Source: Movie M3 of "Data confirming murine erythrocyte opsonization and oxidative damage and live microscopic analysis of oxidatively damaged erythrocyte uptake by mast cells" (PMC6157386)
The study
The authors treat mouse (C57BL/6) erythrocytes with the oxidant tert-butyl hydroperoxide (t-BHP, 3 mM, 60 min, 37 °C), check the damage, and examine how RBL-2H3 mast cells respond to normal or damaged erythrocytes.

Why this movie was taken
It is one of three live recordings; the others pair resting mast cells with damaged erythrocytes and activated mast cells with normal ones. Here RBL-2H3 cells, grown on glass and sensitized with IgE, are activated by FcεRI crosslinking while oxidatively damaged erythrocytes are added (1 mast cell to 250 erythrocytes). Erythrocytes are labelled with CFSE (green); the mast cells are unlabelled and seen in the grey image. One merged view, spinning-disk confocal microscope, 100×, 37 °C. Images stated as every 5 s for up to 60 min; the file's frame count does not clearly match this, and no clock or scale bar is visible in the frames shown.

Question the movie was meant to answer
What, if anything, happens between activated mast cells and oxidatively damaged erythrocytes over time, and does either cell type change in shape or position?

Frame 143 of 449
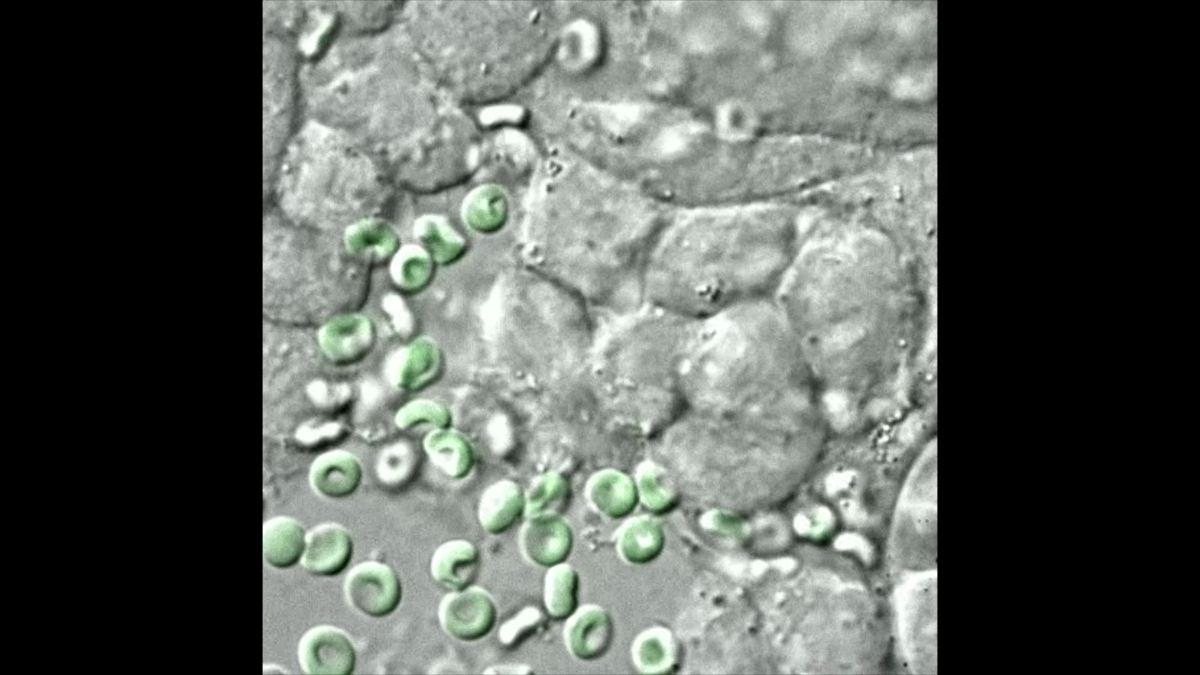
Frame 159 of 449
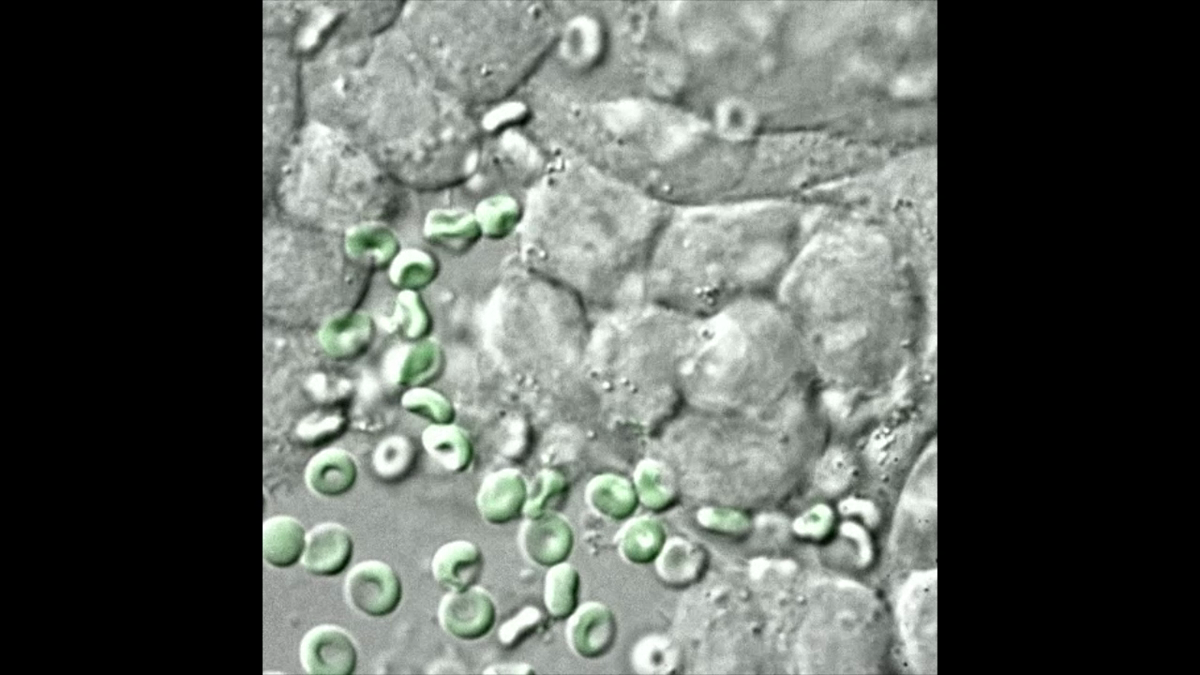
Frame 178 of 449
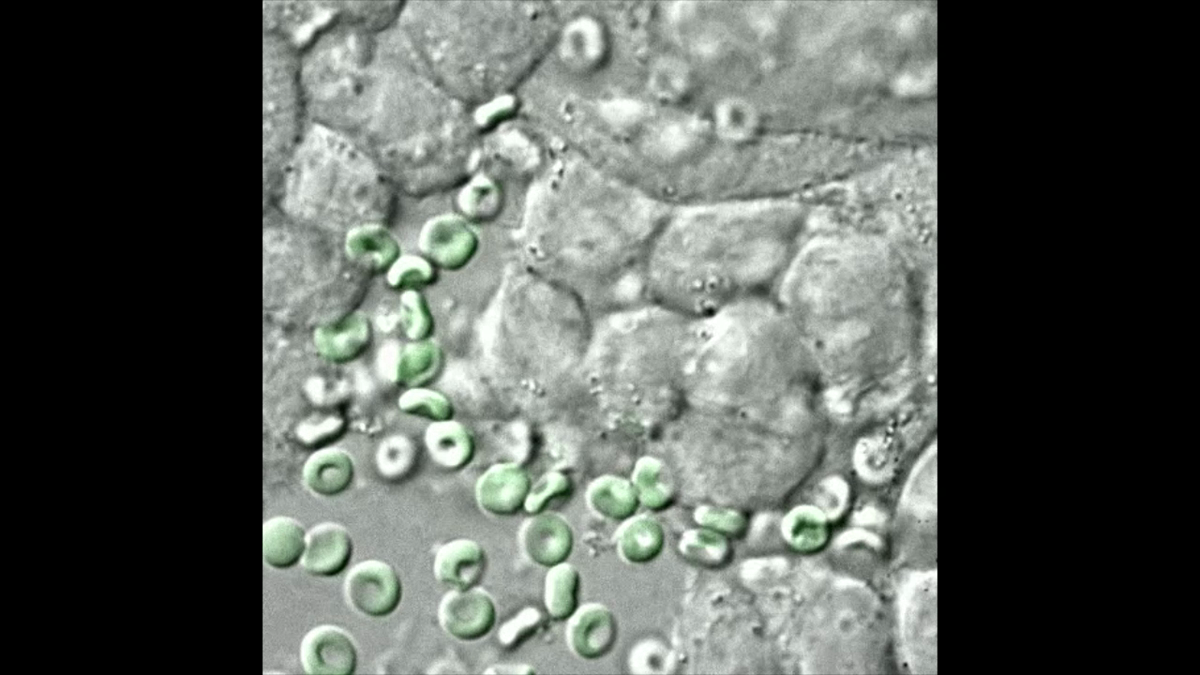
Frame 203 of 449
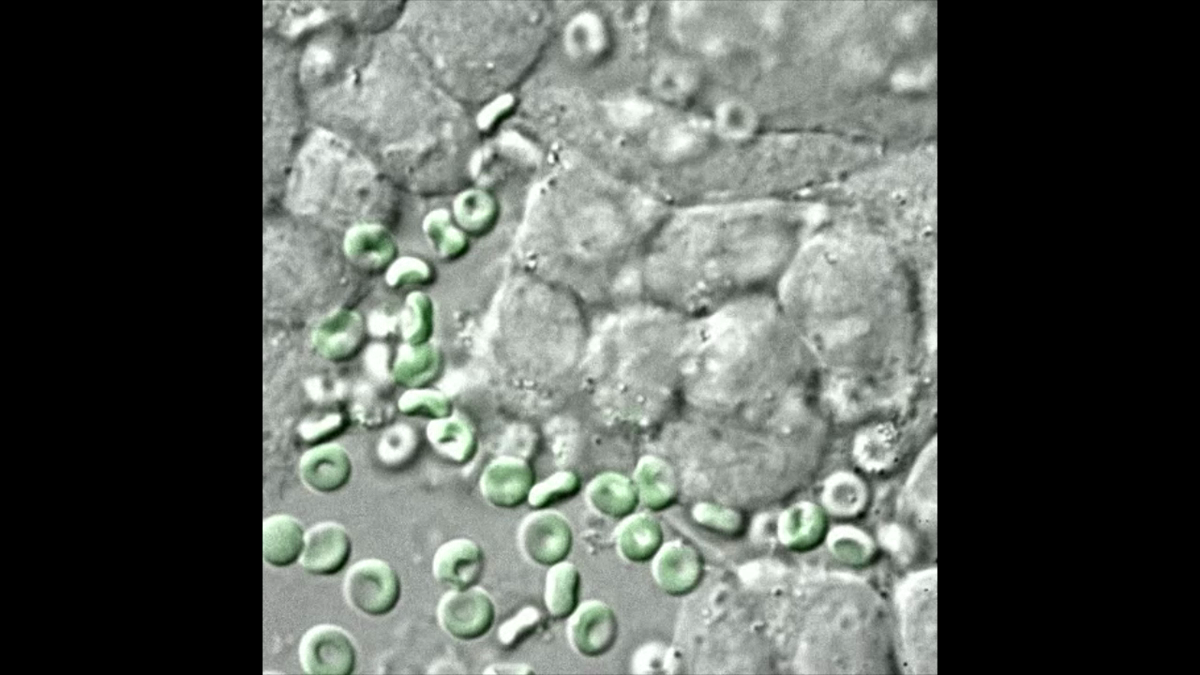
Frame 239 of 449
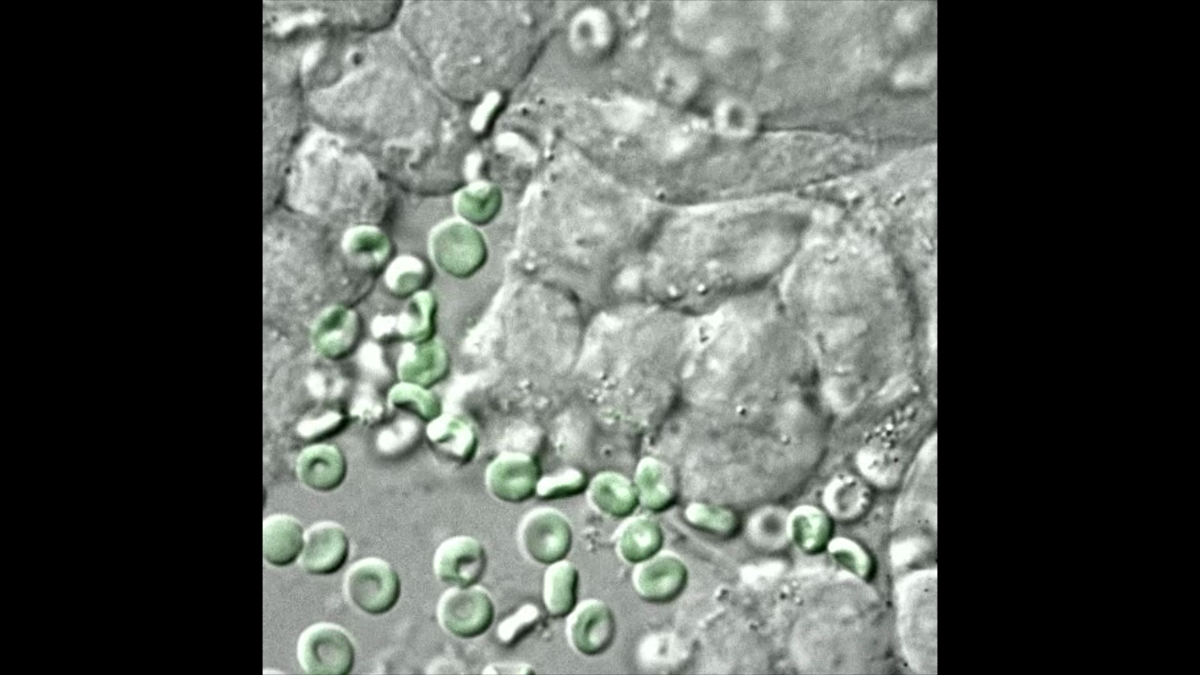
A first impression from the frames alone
A pale erythrocyte-like body sharpens on the cluster's skirt, then loses its outline in place. Seen: a pale upright oval becomes distinct around frames 141-159, looks like a partly hidden ring around frames 167-218, then merges with mast cell texture by about frame 231. A blurred bright patch stays at nearly the same place to the end. The notes record its arrival but not its fate. Inference: a mast cell fold may have covered or partly enclosed it, which would be a third candidate beside the two at the lower mast cell. Tilting, lifting out of the plane, or departure with a ruffle left behind would look similar. It shows no clear CFSE, so uptake cannot be claimed.

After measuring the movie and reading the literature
Red cell blurs at mast cell edge
One erythrocyte at the edge of an activated mast cell turns face-on and then loses part of its crisp outline without being seen to leave; the paper's own Figure 7 already marks this same cell as being taken up, but neither movie nor figure tests whether it is inside.

Whether this erythrocyte is inside the mast cell cannot be tested here: there is no z-stack, membrane dye or outside stain for this movie. What follows concerns one body.

It is a real, trackable object. A blurred pale patch moves onto the granular skirt from about frame 116, becomes an upright oval at 139-157, turns through a C-shape, and at 182-224 is a face-on ring with a central dimple, overlapped from below by a green erythrocyte. That sequence identifies it as an erythrocyte by shape.

Its outline is lost only in part. The right edge weakens from 24.9 to about 12 grey levels per pixel, into the range of skirt texture. The top edge does not weaken and is strongest at the end, 20.3. Its ring pattern is still recognisable at frames 228-246 and drops to the level of plain texture only from about frame 300. So 'merged by frame 231' is too early and too complete. The blur is local: 6 of 6 erythrocytes on glass keep their edges, and field sharpness is flat. The edge is continuous in the kymograph, so departure is unlikely, though identity after frame 300 is less secure.

Blurring is weak evidence of uptake. Three of 3 other pale erythrocytes in this movie also lost edge strength at the spots sampled. A body among normal erythrocytes in M2 sharpened and blurred, and one in M1 faded by eye. Tilt and a change of height explain most of this; skirt texture lying over the ring at 224-240 keeps a covering fold possible. Green stays near mast cell background throughout; that this reflects height rather than dye loss is inference. The green neighbour dims more than 6 of 6 glass erythrocytes, so something more than bleaching happens there, of unknown cause.

The source paper already has this cell. The file holds 365 different images, 30 min 20 s at 5 s, matching the Fig. 7 clock. At 11:00 an uptake arrow points at this body. At 53:55, beyond the file's end, a circle marks it and its neighbours as engulfed. A related study with the same oxidant used a z-stack for endothelial cells (PMC6135875).

The reader's event is therefore a published example. What remains is a caution: for this cell, the engulfment label rests on single-plane appearance.

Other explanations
(a) Covered or engulfed by a mast cell fold, as the paper labels it: about 30%. For: texture over the ring; still at the cell edge at 39:20 and 53:55 in Fig. 7; its green neighbour's signal falls to 0.40 of its level (33.7 at 200-217 to 13.4 at 431-449), more than 6 of 6 glass erythrocytes (0.52-0.82), so that neighbour is rising or changing too. Against: no rim was seen crossing the body; the top edge strengthens; a body with normal erythrocytes also blurs. (b) It left and a ruffle or cell edge replaced it: about 8%; the kymograph edge is continuous, but late template matches are no better than texture. (c) Whole-frame focus, drift or compression: under 2%. (d) Lysis in place: a few per cent; untested.

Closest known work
PMC6157386 (opened): the same cell in the same recording, marked as uptake and later as engulfed. Left over as new: only the measured, partial, one-sided outline loss. PMC6135875 (opened in passages): t-BHP erythrocytes adhere to and are engulfed by brain endothelial cells, with time-lapse plus confocal z-stack; same oxidant, different cell, and it has the z-stack that this movie lacks. PMC13163024 (abstract only): live uptake of damaged erythrocytes by an endothelial line. Companion paper, Immunology Letters 2018, doi 10.1016/j.imlet.2018.04.002: not opened; its title proposes mast cells as scavengers of damaged erythrocytes, so it may test uptake directly.

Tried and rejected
A fixed-patch edge measure was set aside because the sharp green neighbour enters the patch. My first draft called the outline loss confirmed from the right edge alone; the top-edge and template tests narrowed this. A claim about the body's size was dropped because size was not measured. Dye loss by this body is not supported: it is near background green from the start. General defocus was rejected. A wide sheet meant to count pale erythrocytes that turn green was too small to use. Four literature searches gave no closer independent paper.

